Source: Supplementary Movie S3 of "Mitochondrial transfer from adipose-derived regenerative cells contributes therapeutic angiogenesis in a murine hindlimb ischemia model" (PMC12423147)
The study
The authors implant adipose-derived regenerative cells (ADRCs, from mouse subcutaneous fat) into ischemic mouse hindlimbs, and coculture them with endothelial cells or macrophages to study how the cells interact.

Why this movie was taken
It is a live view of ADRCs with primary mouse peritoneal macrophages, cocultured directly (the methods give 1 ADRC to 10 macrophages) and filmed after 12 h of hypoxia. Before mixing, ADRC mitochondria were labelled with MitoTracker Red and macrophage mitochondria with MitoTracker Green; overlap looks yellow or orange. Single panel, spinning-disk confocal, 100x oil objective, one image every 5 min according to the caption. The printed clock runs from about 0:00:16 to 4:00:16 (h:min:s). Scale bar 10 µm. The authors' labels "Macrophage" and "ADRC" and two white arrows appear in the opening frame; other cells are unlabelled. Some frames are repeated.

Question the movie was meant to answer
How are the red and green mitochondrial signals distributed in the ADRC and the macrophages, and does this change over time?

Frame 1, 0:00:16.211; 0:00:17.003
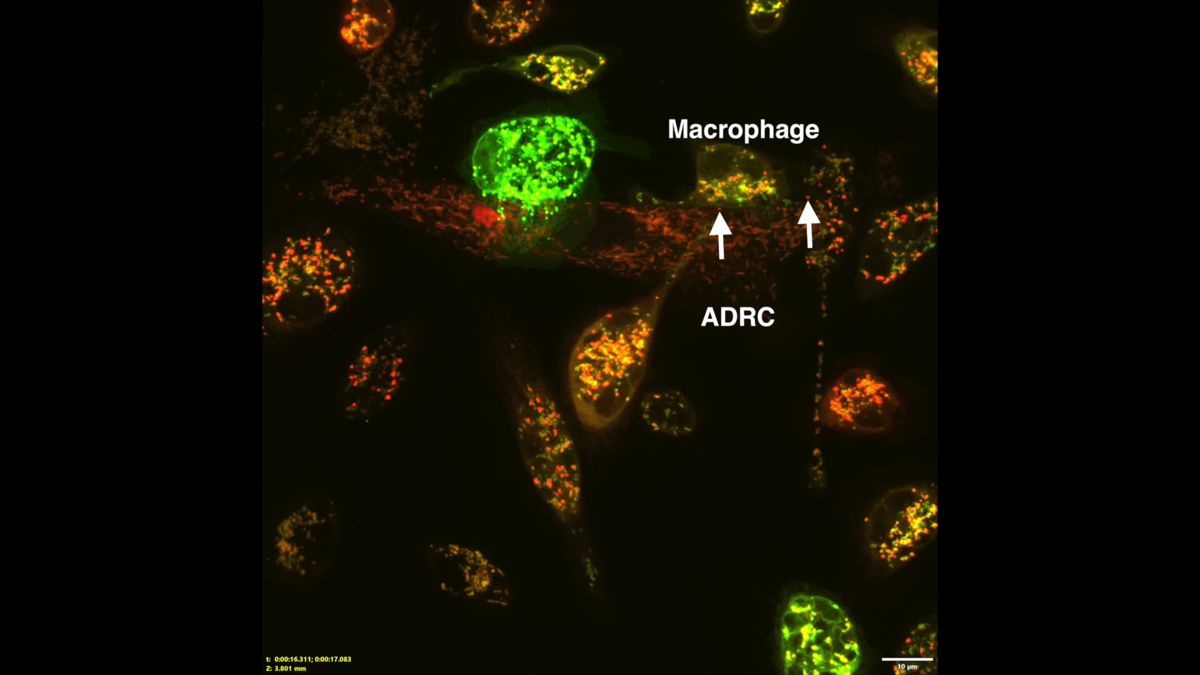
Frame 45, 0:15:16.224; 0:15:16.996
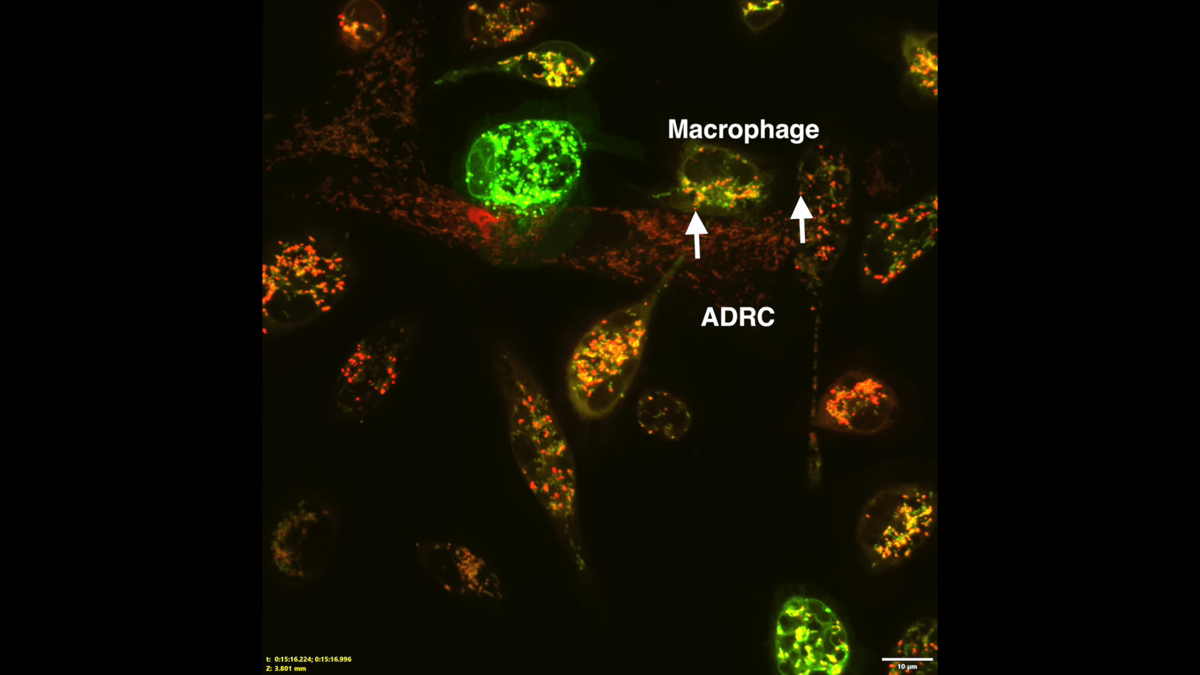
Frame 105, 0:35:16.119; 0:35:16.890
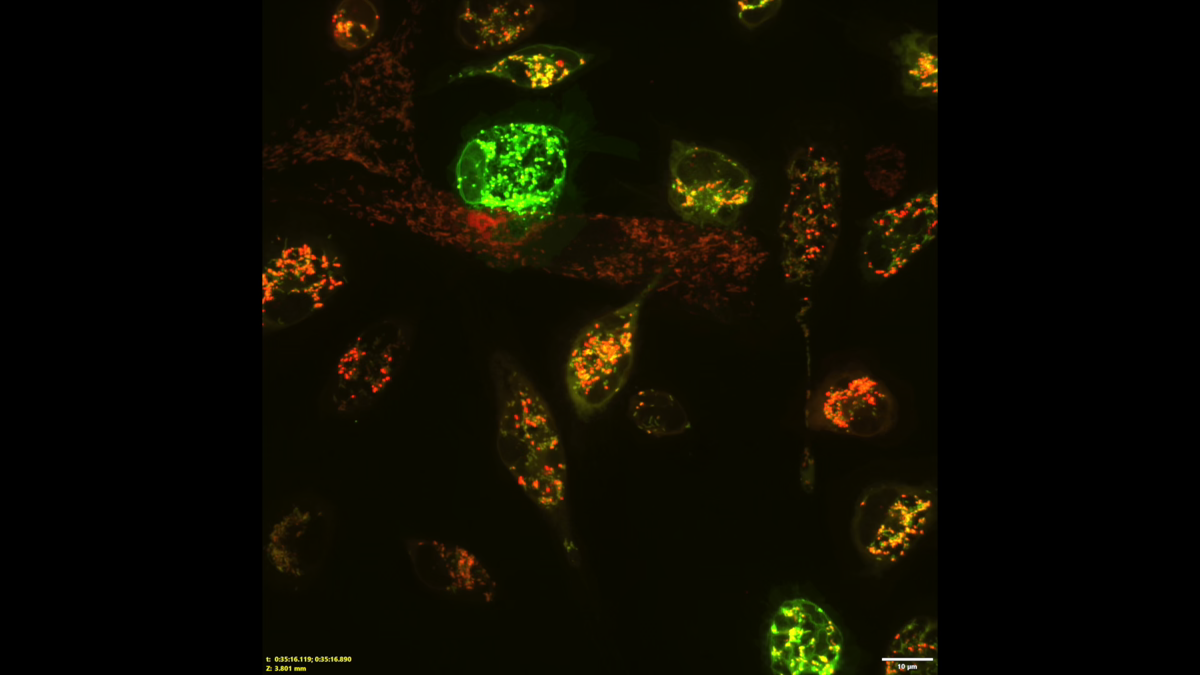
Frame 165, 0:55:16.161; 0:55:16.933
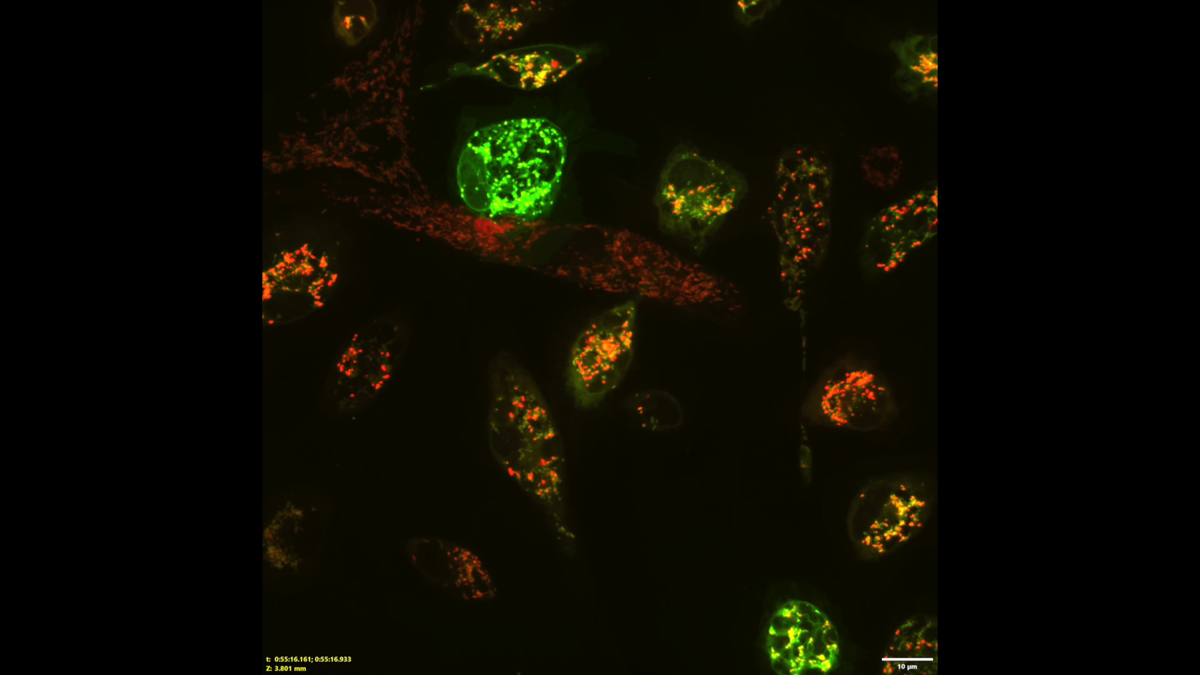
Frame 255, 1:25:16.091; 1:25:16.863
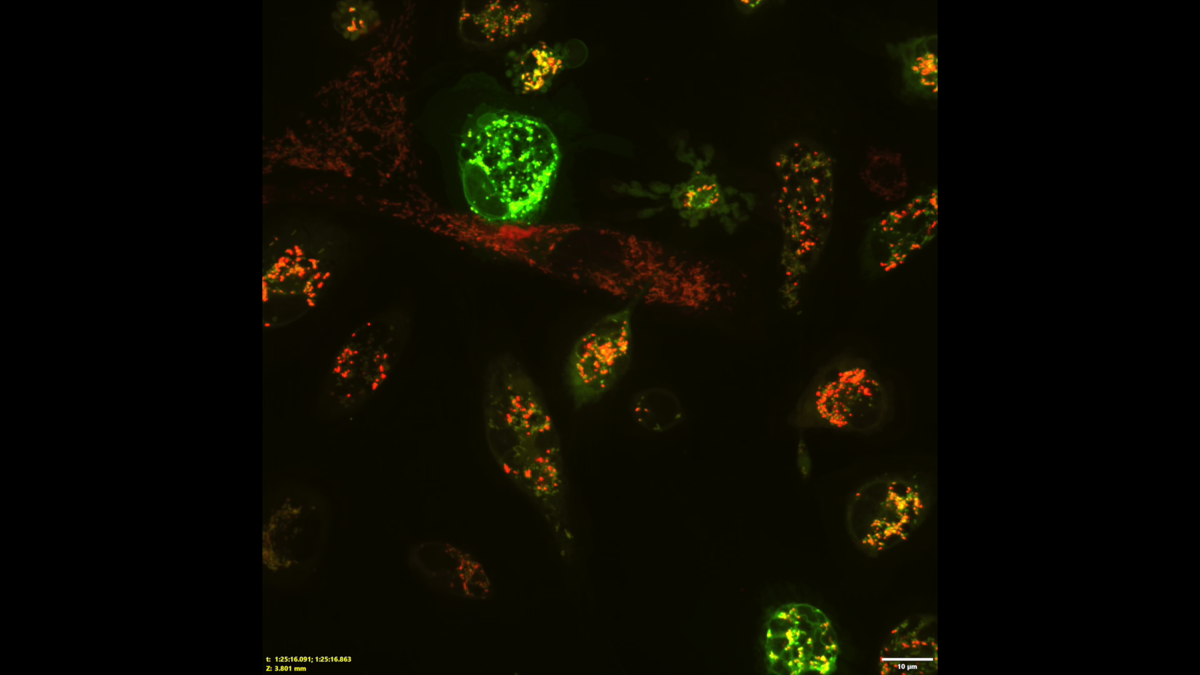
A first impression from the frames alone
MitoTracker Red-rich and MitoTracker Green-rich organelles stay partly separate inside the same macrophage. The frames show discrete MitoTracker Red-rich puncta beside finer MitoTracker Green-dominant threads or puncta within one cell, alongside truly mixed organelles. The early hooked side process of the labelled macrophage is also richer in MitoTracker Green than the cell body. Freely leaked dye should stain all polarised mitochondria of one cell to a similar ratio. Persistent segregation therefore favours discrete acquired organelles, or lysosomes holding ADRC material, beside native mitochondria. This is inference: organelles with different potential or dye affinity could also differ. The two clock times per frame are about 0.8 s apart and may be sequential channels, so fast organelles could appear falsely offset.

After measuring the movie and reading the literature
Red dots stay apart from greener macrophage threads
In several macrophages grown with dye-labelled fat-derived cells, bright red dots and finer, greener threads keep their own colour balance from one image to the next, but whether the dots are donated mitochondria, digestive compartments or altered host mitochondria cannot be told from this movie.

The tests that would identify the red dots (a lysosome marker, a genetic mitochondrial tag at this resolution, conditioned medium alone, macrophages alone) do not exist in this data set. Two checks also went against stronger claims. The green-rich hook of the labelled macrophage is only a trend (p=0.06). My first explanation, that threads drain red while dots keep it, failed when the same objects were followed: ratio change per hour included zero in 6 of 6 macrophages for both classes.

What remains is a real, modest observation. Macrophages contain bright red-rich dots beside fine, greener threads. The spread of red/green ratio was wider than in the ADRC of the same field in 7 of 7 macrophages at the first image, at 35 min and at 4 h. In the 4 of 4 cells followed, objects kept their ratio rank between images, and 94-99% stayed on their own side of the median. Channel delay is unlikely (best shift 0 pixels in 6 of 8 cells, 1 pixel in 2), and unsaturated objects show the spread too.

Calling this two populations is less secure. Distinct classes were found in 0 of 7 macrophages at the start, 1 of 7 at frame 105, 4 of 6 at frame 341 and 5 of 7 at the end. The late widening may reflect fading, haze, unclipping or loss of faint objects. The narrow ADRC control comes from one region here; some ADRCs in Movie S1 were broad, and Movie S2 did not show the widening.

Identity is open. Dots are brighter in both colours than ADRC mitochondria in 8 of 8 cells, which argues against single unaltered donor mitochondria, though thick cells may exaggerate this. I favour endolysosomes or engulfed material narrowly over unequal or damaged host mitochondria. Red in threads is compatible with dye transfer, documented in neurons (PMC13030966).

The paper shows these cells in Fig. 3C and plots line profiles in Supplemental Fig. 3D and Movie S5, where some red peaks lack matching green, yet describes high colocalisation. Fig. 5 and Supplemental Fig. 2 add nothing on this point. The nearest paper, PMC10042539, already shows genetically tagged donor mitochondria staying distinct in cancer cells. New here is only the stable unequal dye ratio in this cell pair, from one movie. Its use is a caution: yellow is not evidence of merging. A lysosome marker with a conditioned-medium control would decide.

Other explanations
A. Host mitochondria of unequal potential, damage or dye affinity (0.35). For: continuous ratios early (0 of 7 two-class at frame 1); red-rich bodies contain green, loosely following thread green across eight cells (Spearman 0.64, p=0.09); CMXRos can cause light damage (abstract) and some cells collapse in view. Against: stable rank, which does not exclude stable unequal mitochondria.

B. Intact ADRC mitochondria, unfused (0.2). For: similar ratio, discrete, stable. Against: brighter in both colours than ADRC mitochondria.

C. Sequential-channel lag (<0.03). Against: best shift 0 pixels in 6 of 8 macrophages, 1 pixel in 2 of 8; stable identity in slow cells. Individual fast organelles remain untested.

D. Saturation (<0.05 for segregation itself). Spread persists in unsaturated objects, though early red-end values are compressed, so part of the widening at the red end may be unclipping.

E. Widening from bleaching, haze clearing, focus, loss of faint objects or unclipping (0.6 for the widening). Not excluded: same-object ratios do not diverge significantly, and one cell's late two-class result vanished when faint objects were removed.

F. Bleed-through. May set floor ratios, especially green in ADRCs; a fixed bleed cannot make stable unequal ratios in one cell.

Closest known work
Nearest: PMC10042539 (opened passages). Genetically tagged macrophage mitochondria stay distinct from the host network in cancer cells for about 15 h, lack potential, and 57% do not overlap LysoTracker. Same: separate organelles in one recipient. Differs: opposite direction and genetic tags; here dyes only. What is left as new: persistence of unequal dye ratios in ADRC-macrophage coculture, seen in one movie.

PMC13030966 (opened passages): MitoTracker reaches neuronal mitochondria from astrocytes or medium without organelles. Offers a source for red in threads; differs in cells and in having no dot-versus-thread analysis in passages read.

PMC10917768 (opened passages): MitoTracker Red signal passes between cells, including macrophages, without mitochondria, and depends on contact; its wash test argued against free residual dye. Same caveat.

PMC10924100 (opened passages): CMXRos-labelled stem Leydig cells and macrophages; similar labelling, no separation analysis seen.

PMC7330858 (opened passages): MSC mitochondria in photoreceptor-like cells mostly apart from host lysosomes to 48 h; this counts against a lysosomal reading, in a non-phagocyte.

PMC6009383 (abstract only): CMXRos photosensitisation. PMC4982045, PMC13655360 (search openings only).

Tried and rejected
Rejected after rechecking: selective loss of red from threads (a check suggested it; checks did not support it in same objects). Tracking has limits: matched objects favour bright, slow ones, and ADRC objects matched poorly (34%), so slow drainage in lost objects is not excluded.

Also: late two-class result in left small, due to faint objects. Hooked process: trend only. Size: red-rich bodies were wider at a fixed threshold but not at half-maximum, so size is not evidence. Main ADRC box contaminated by overlying cells (dBIC 77; frames 179 and 239). S1 ADRCs partly broad, so the narrow ADRC control rests mainly on one S3 region. S2 did not repeat the SD rise. Macrophage identity of unlabelled cells is inferred from shape.

